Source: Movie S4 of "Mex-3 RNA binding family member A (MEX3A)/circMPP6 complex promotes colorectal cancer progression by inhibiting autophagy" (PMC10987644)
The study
The authors examine the RNA-binding protein MEX3A in human colorectal cancer cells. They compare full-length protein, a truncation called MEX3A-IDRs (apparently the intrinsically disordered regions alone) and a version with those regions deleted (IDRs△), asking whether the disordered regions affect how the protein assembles in the cytoplasm.

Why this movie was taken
It is one of six fluorescence recovery after photobleaching (FRAP) movies, two cell lines for each of the three constructs. Here live SW480 colorectal cancer cells express EGFP-MEX3A-IDRs; green is the EGFP-tagged protein. One cytoplasmic body, called a droplet by the authors, was bleached with a 488 nm laser (90% power, 30 s in the methods) on a Zeiss LSM880 confocal with fast Airyscan. Images were taken every 0.5 s after bleaching, with tracking for 6 min. Single panel; no clock or scale bar is seen in the first and last frames. Whether the file includes frames before or during bleaching is not stated; many file frames are duplicates.

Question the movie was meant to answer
What happens to the EGFP signal of the body after bleaching, and over what time?

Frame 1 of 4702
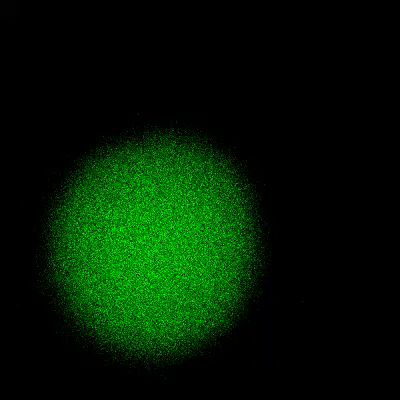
SW480 cells are expressing the EGFP-tagged disordered regions of MEX3A, and here they have gathered into a single cytoplasmic body that fills much of the view. Full-length MEX3A binds RNA through two KH domains and carries a C-terminal RING domain. This truncation apparently keeps only the flexible stretches, so it asks whether they can build an assembly by themselves. In other RNA-binding proteins, such regions hold together through many weak, short-lived contacts, so molecules can enter, leave and mix inside a condensate; if those contacts harden, exchange slows or stops.

Bleaching will destroy EGFP fluorescence without removing the protein. Any returning signal would therefore mainly report unbleached molecules arriving from the cytoplasm or from unbleached parts of the body, and its speed and extent would show how mobile the protein is.

For now the body is strongly fluorescent and shows no dark bleached zone, so this is probably the pre-bleach state. The protein is spread through the interior without a hollow core or distinct subcompartments, and the rounded outline fits a liquid-like body but does not prove fluidity. The surrounding cytoplasm looks almost empty, suggesting strong enrichment in the body, although a dilute pool could fall below the display threshold.

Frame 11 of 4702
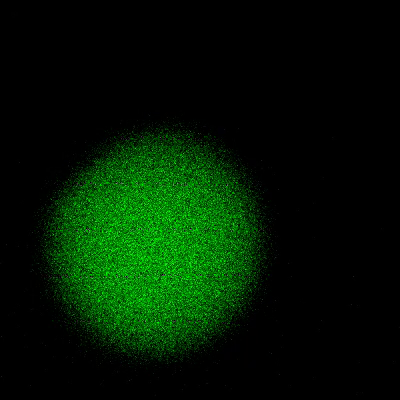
The body has not visibly changed: MEX3A-IDRs remains concentrated through its whole interior, with the same rounded outline and no bleached zone. The fine grain differs between frames, but that is photon noise rather than protein moving. The signal is lower by about 3%, slightly more than the usual flicker; a little loss of EGFP under the imaging laser, a focus change or the encoding of the opening image could each explain this, so it need not mean protein leaving.

A steady signal does not mean still molecules. If the disordered regions exchange with the cytoplasm, entry and exit could balance and leave the total unchanged, and a locked, solid-like assembly would look just the same. Only bleaching can separate these, by marking the resident molecules dark so that replacements stand out. The stretch is also probably very brief, since many file frames are duplicates, so this stability serves mainly as a baseline for judging the later loss and any return of EGFP.

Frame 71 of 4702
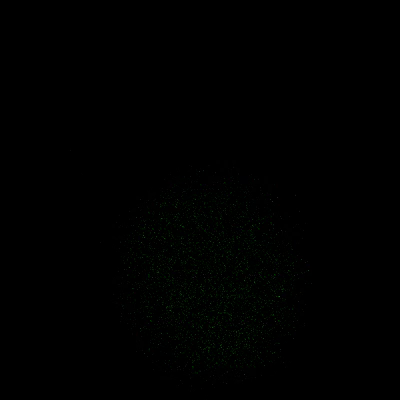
Bleaching has destroyed nearly all the EGFP fluorescence in the body: under 1% of the central signal is left in the first dark images, and about 3% is present now. The tagged protein is presumably still there but dark. The loss spans the whole visible section, so the body has no bright in-plane reserve to refill itself; unbleached MEX3A-IDRs would have to come from the surrounding cytoplasm or from parts of the body above or below focus. The body has also shifted by about a third of its width across the bleach, through cell movement or stage drift, and this could have left one flank slightly less bleached.

Over these few seconds the faint signal grows several-fold, and at first it is uneven: it starts denser on one side of the body and then begins to even out. Protein entering or surviving on that side and then spreading through the interior would look like this, although the counts are very low. EGFP recovering from a dark state should be less of a concern. In the companion SW480 movie of the IDRs△ form, bleached under the stated common protocol, almost nothing has returned by this stage, so the rise here more likely reports MEX3A-IDRs molecules moving.

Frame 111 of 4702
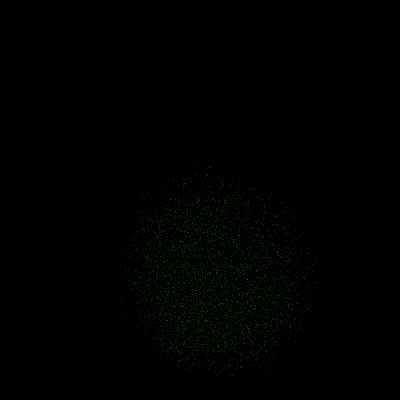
MEX3A-IDRs fluorescence keeps returning to the bleached body. EGFP signal in its centre nearly doubles over this interval, well beyond the frame-to-frame noise, but reaches only about 5–6% of its level before bleaching. If the duplicated frames play back the stated half-second imaging, this took about three seconds, so recovery is under way but still at its foot.

The early one-sided pattern keeps fading as signal thickens throughout the interior, and no bright shell forms around the rim. If arriving protein diffused slowly inward from all sides, such a shell should come first. Molecules probably spread through the body within seconds, faster than they are supplied, or unbleached protein comes from above and below the focal plane. The surrounding cytoplasm still shows almost no signal, so any dilute pool feeding the body is probably small, which could keep entry slow.

The sustained rise fits exchange through short-lived contacts between disordered regions. EGFP returning from a dark state can also take seconds (PMC4169462), but the bleached IDRs△ bodies stay below 1% at the same stage, so this can supply little of the signal here.

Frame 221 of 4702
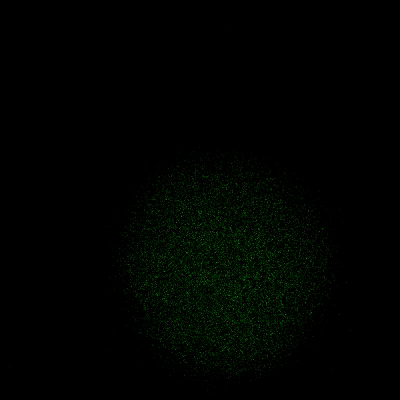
The bleached body keeps regaining EGFP fluorescence: over roughly eight seconds more, assuming the file spans the stated six minutes, MEX3A-IDRs signal in its centre climbs from about 5–6% to 14% of the level before bleaching. Only a small part of the visible pool has returned, and the rise has not begun to slow.

The centre is brighter than the periphery, and signal thins toward the edge, much as it did before bleaching. This further weakens the picture of protein creeping slowly inward from the rim. Entering molecules probably mix through the body faster than they arrive, or unbleached protein moves in from above and below focus. A rounded body is also thinner at its edge, which could add to the central brightness.

A rise lasting this long points to mobile molecules linked by short-lived contacts. EGFP leaving a dark state is an unlikely main cause, because the bleached IDRs△ bodies have regained less than 1% by this point. The rise does not separate cytoplasmic exchange from internal mixing.

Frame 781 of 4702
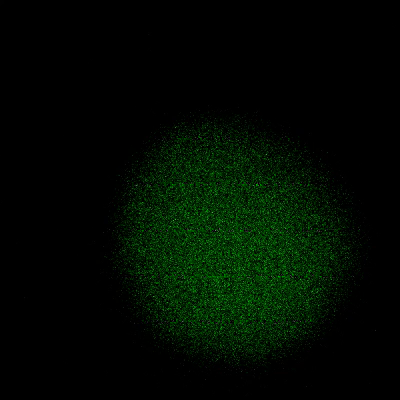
MEX3A-IDRs fluorescence keeps building in the bleached body for roughly another 40 seconds, if the file spans six minutes, bringing its centre from about 14% to 39% of the level before bleaching. The rise is steepest early in the interval and roughly half as fast toward its end, as expected when dark molecules are progressively replaced. So prolonged a return strengthens the case for mobile protein held by short-lived contacts.

The signal still rises throughout the interior with no leading rim, so arrival, rather than mixing inside, probably sets the pace. The supply could be a dilute cytoplasmic pool too faint to see or unbleached protein above and below focus.

The body also shifts, and its visible outline becomes broader and less evenly round, ending slightly wider than before bleaching. Recovering edges crossing the display threshold, or a change in focal level, could explain much of this without growth; a focus change could also contribute to the brightening.

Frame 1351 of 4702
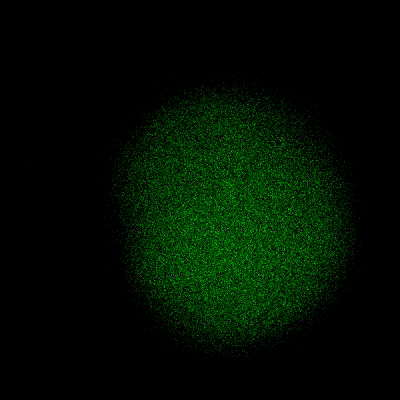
MEX3A-IDRs fluorescence is still returning, but more slowly. Over roughly another 44 seconds, if the file spans six minutes, the centre of the body brightens by about a quarter, from some 39% to 50% of its level before bleaching. A slowing rise is expected as bright molecules replace dark ones. It could also mean that the bleach used up much of a limited unbleached pool, or that some protein exchanges slowly, so an incomplete return would not by itself prove a solid-like fraction. No bright shell appears, so mixing inside still does not appear to limit the recovery. One flank looks dimmer by the end, while the outline is uneven there; a thinner or tilted part of the body is more likely than a poorly exchanging region.

The body also moves, and its outline alternates between rounder and more oval. Recovering edges crossing the display threshold cannot by themselves explain these reversals. Movement during the line scan, changing focus, or a soft body being pushed by the cytoplasm could, so they are only weak evidence for fluidity.

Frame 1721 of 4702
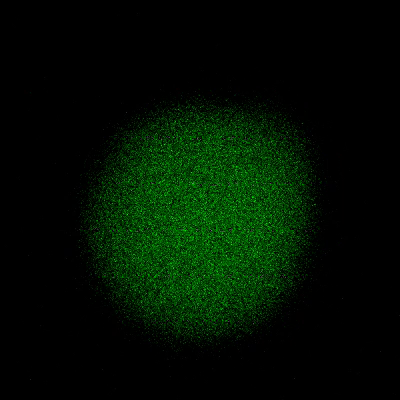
MEX3A-IDRs fluorescence is still clearly returning: over roughly 28 seconds, if the file spans six minutes, the centre of the body rises from about 50% to 58% of its level before bleaching, a gain many times larger than the flicker between frames. Recovery has not slowed further in this stretch. Signal summed over the whole section rises too, by about an eighth, so bright protein must still be outpacing the EGFP lost to imaging. The slightly steeper central gain may owe something to shape: the flank that looked dim fills in as the body rounds and shortens, which could thicken its centre or bring it into better focus.

The signal remains smooth across the interior, which still fits good internal mixing. The body shifts sideways by a little over a tenth of its width and stays in one piece, while its outline becomes somewhat shorter and flatter along one side. Cytoplasmic movement or a change in focal level could do this, so the shape adds little about fluidity.

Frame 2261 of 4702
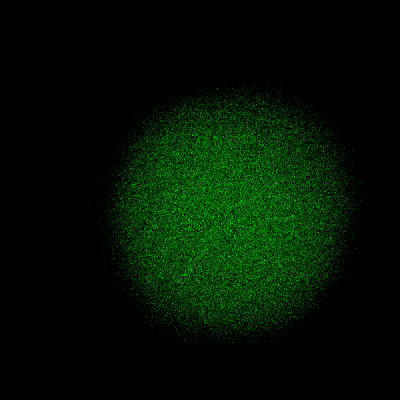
MEX3A-IDRs fluorescence in the body finishes climbing and levels off within this interval. Over roughly 41 seconds, if the file spans six minutes, the centre rises from about 58% to 63% of its level before bleaching by mid-interval, then stays there or dips slightly. Signal summed over the section still gains about 8%, more slowly than before. Bright and dark molecules may now be trading places with little net change in density. If this body held much of the cell's tagged protein, bleaching it would have removed much of the total EGFP, so even fully mobile molecules could restore only part of the signal. A slowly exchanging fraction or bleaching during imaging could give the same shortfall.

The body narrows slightly, then rounds up again; it first continues its sideways drift, then reverses and moves back by nearly a fifth of its width. It stays in one piece, and the flattening noted earlier was temporary. Relaxation of a soft, liquid-like body would fit, but so would motion during scanning or a shift in focus. The interior remains smooth, with no lasting dark patch to suggest a poorly mixed region.

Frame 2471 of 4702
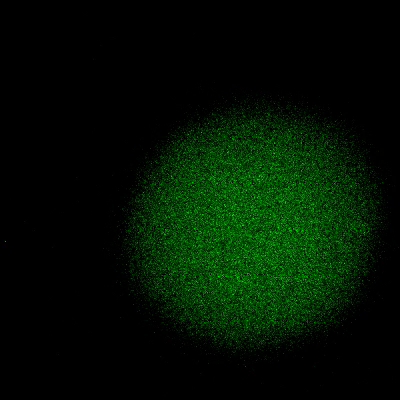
The MEX3A-IDRs body stays on its plateau: over roughly 16 seconds, if the file spans six minutes, its EGFP signal neither rises nor falls beyond the flicker. A level signal despite repeated imaging suggests that bleaching by the scan is slight or is offset by arriving bright protein; the frames cannot tell which.

The whole body drifts by about a tenth of its width, slowly at first and fastest at the end, and its outline becomes slightly broader and oval. Its signal moves with it as one smooth unit, leaving no trail and shedding no fragments, so the assembly holds together while the cytoplasm probably carries or pushes it. Mild deformation would suit a soft condensate, but motion during scanning or a shift in focus could also stretch the outline. Because brightness holds steady through this movement, any change in focal level here was probably too small to alter the recovery reading much.

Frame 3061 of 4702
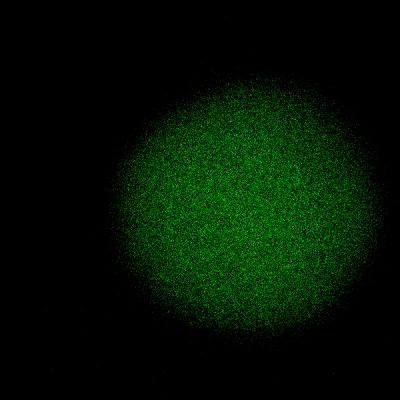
The MEX3A-IDRs body broadens while its signal thins slightly: over roughly 45 more seconds, if the file spans six minutes, its cross-section widens by about 4% and its central EGFP signal falls by about as much. Summed over the section, however, the signal still creeps up by about 3%. Protein spreading over a wider area would do this, as if the body were flattening, and so would a change in focal level or some swelling; loss of bright protein is not needed to explain the dimmer centre.

The density alone would suggest that refilling has ended, but the summed signal does not quite support that. A small cytoplasmic pool could still be feeding the body slowly, or more of its unbleached mass could be coming into the focal section. A non-exchanging fraction interspersed evenly among mobile molecules would also look this smooth, so uniformity does not rule one out.

The body shifts by about a tenth of its width, mostly in one quick step near mid-interval, then moves less. It remains whole as its outline tilts, rounds up and ends slightly oval, probably moved by the cell or stage.

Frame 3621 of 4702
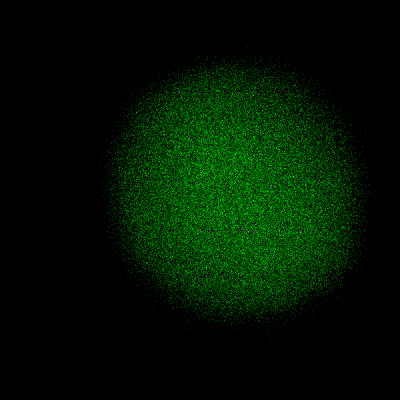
The MEX3A-IDRs body dims briefly and then recovers: over roughly 43 seconds, if the file spans six minutes, its central EGFP signal falls by about 8% in the first quarter of the interval, while the outline widens, and then climbs to about 63% of its level before bleaching as the outline narrows again. Dimming with widening and its reversal point to a change in focal level or a body that flattens and rounds up, rather than protein leaving and returning. Summed over the section, the signal ends about 6% higher, so slow refilling may continue, although better focus could account for part of this gain.

The near-level density does not show that molecules have stopped moving. Once bright and dark copies are evenly mixed, further exchange inside the body is invisible, just as it was before bleaching; a second bleach of only half the body would test whether the protein is still mobile, and in other condensates this has revealed internal mixing (PMC9758202).

The body stays whole. It barely moves at first, then shifts by less than a tenth of its width, mainly late in the interval, probably carried by the cell or stage. The signal remains smooth, with no sign of separate subdomains forming.

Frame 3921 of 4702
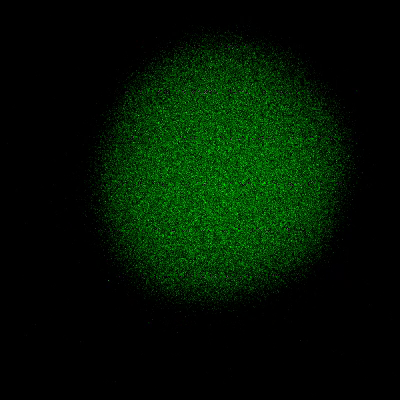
The MEX3A-IDRs body stays on its plateau: over roughly 23 seconds, if the file spans six minutes, its EGFP signal changes no more than the flicker and remains smooth throughout. Its cross-section also keeps about the same size, so there is no sign of the body dissolving, growing or fusing with another. Protein entry and exit, if they continue, are probably close to balanced.

The body moves by just under a tenth of its width overall, but not steadily: it shifts sideways early, drifts partly back, then moves in a different direction near the end. This wandering would fit jostling by the cytoplasm or cell movement better than a constant stage drift, although irregular stage movement could look the same. One side flattens briefly and rounds out again, while the assembly stays whole. A soft body could do this, but so could motion during scanning, so it adds little to the case for fluidity.

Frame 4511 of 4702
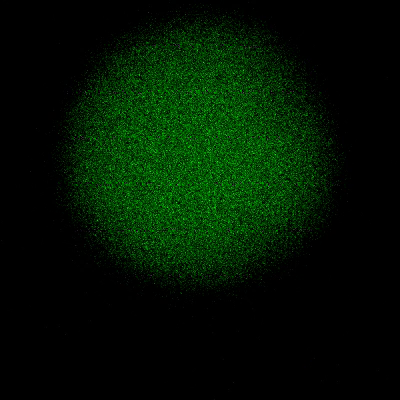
The MEX3A-IDRs body broadens again as its signal thins: over roughly 45 seconds, if the file spans six minutes, its cross-section widens by about 3% while its central EGFP signal falls by about 4%. The signal summed over the section does not fall and rises by about 2%. The dimmer centre therefore does not show protein being lost or EGFP being bleached by imaging. The same material seems to be spread over a wider section, as a flattening body, a shift in focus or some swelling would produce.

No second wave of recovery appears. Arrival of bright protein and the small losses from imaging are probably close to balanced, but the frames cannot show how fast either is. The signal stays smooth inside, so there is no sign of a poorly mixed region.

The body shifts by about 14% of its width in two steps, one near the end of the first third and another in the second half, then nearly stops. One side flattens and partly rounds out again, but the assembly stays whole, probably moved by the cell or stage.

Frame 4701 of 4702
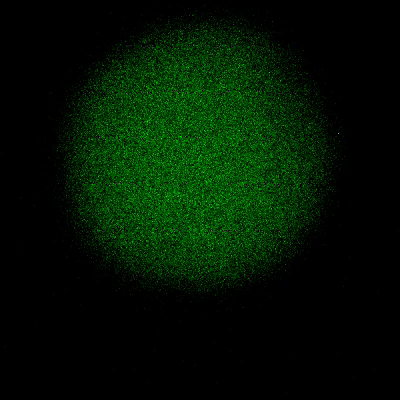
The MEX3A-IDRs body ends the movie near a plateau: over roughly 15 seconds, if the file spans six minutes, its central EGFP signal and the signal summed over its section stay level within a few percent. The body only jostles by a few percent of its width, its outline varying slightly, and stays whole and smooth inside.

Overall, nearly complete bleaching was followed by a return to about 58% of the original central brightness and about 85% of the summed signal. Most of it came within about 100 seconds; the centre had levelled off by about 150–160 seconds, while the summed signal crept up for much longer because the cross-section kept widening.

The protein is therefore probably mobile, so the disordered regions appear able to form an assembly with internal mixing or exchange. The form lacking them behaves differently: in the same cell line, a bleached IDRs△ punctum regains only about 3% of its central signal over the same time. The missing central signal could reflect a bleached-out supply, dilution in a broader body or an immobile fraction; correcting for total cellular EGFP would help to tell.

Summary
The EGFP-tagged disordered regions of MEX3A form one large, smooth cytoplasmic body in an SW480 cell, with little visible protein outside it. They probably hold together through weak, short-lived contacts, so bleached and fluorescent copies can trade places. Bleaching left under 1% of the central signal in the first dark images. Times assume the file spans six minutes.

The earliest signal was denser on one side and evened out within about 10 s; fluorescence then rose throughout the interior, without a bright rim. The centre reached about 14% of its original level by 17 s (frame 221), 39% by 60 s (frame 781), 50% by 103 s (frame 1351) and 58% by 132 s (frame 1721), then levelled off near 60% from about 150–160 s. Signal summed over the whole section kept creeping up, to about 85% of its original value. Arrival of unbleached protein, rather than mixing inside, probably set the pace.

The body stayed whole. Its cross-section became about a fifth wider than before bleaching, and irregular movement after the bleach added up to a net displacement of roughly 0.6 of its width.

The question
After near-complete loss, EGFP signal returns substantially but not fully. The centre reaches half of its plateau at about 40 s and nine-tenths at about 115 s; the summed signal takes about 55 s to reach half of its final value. Frame 1 gives the baseline, frames 71 and 221 the loss and early return, frames 781–1721 the main rise, and frames 2261–4701 the near-plateau, with a temporary dip near frame 3200 when the body looked broader.

The movie answers most of this. Companion movies support a role for the disordered regions: IDRs△ recovers only about 3% of its peak brightness in SW480 and 17% in DLD-1 cells, against about 58% here and 82% for the IDRs in DLD-1. The very small early return in IDRs△ also makes EGFP dark-state recovery an unlikely source of the signal here. Each is one body, and the clock is inferred. The source of the bright protein, and whether the shortfall reflects immobile protein, a depleted pool or dilution in a broader body, remain unresolved.

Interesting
1. Central density levels off while the section widens and its summed signal keeps rising. The body could be flattening, swelling, fusing out of plane or shifting in focus. If it swelled equally in all directions, a fifth more diameter would mean about 1.7 times the volume, enough to offset the lower density; that is a guess. Full-length and IDRs bodies in the companion movies also end wider than they began, from about 4% to about 17%. I am fairly sure of the broadening, unsure of the cause. Z-stacks and an unbleached neighbouring body would test this.

2. Signal first returns on one side, then throughout, with no inward front. The body moved by about a third of its width across the bleach, so one flank may have been bleached less; entry from one side would look similar. Confidence in the early unevenness is moderate, because counts are very low. Mixing may be faster than entry, or supply may come from above and below. Half-body bleaching would measure mixing; bleaching the whole body in 3D would measure entry.

3. The body moves mainly along one axis after bleaching, with sideways wandering. The net movement is clear; its cause is not. Transport, cell migration or stage drift would fit. Tracking against the nucleus and fixed beads, with and without nocodazole, would separate them.

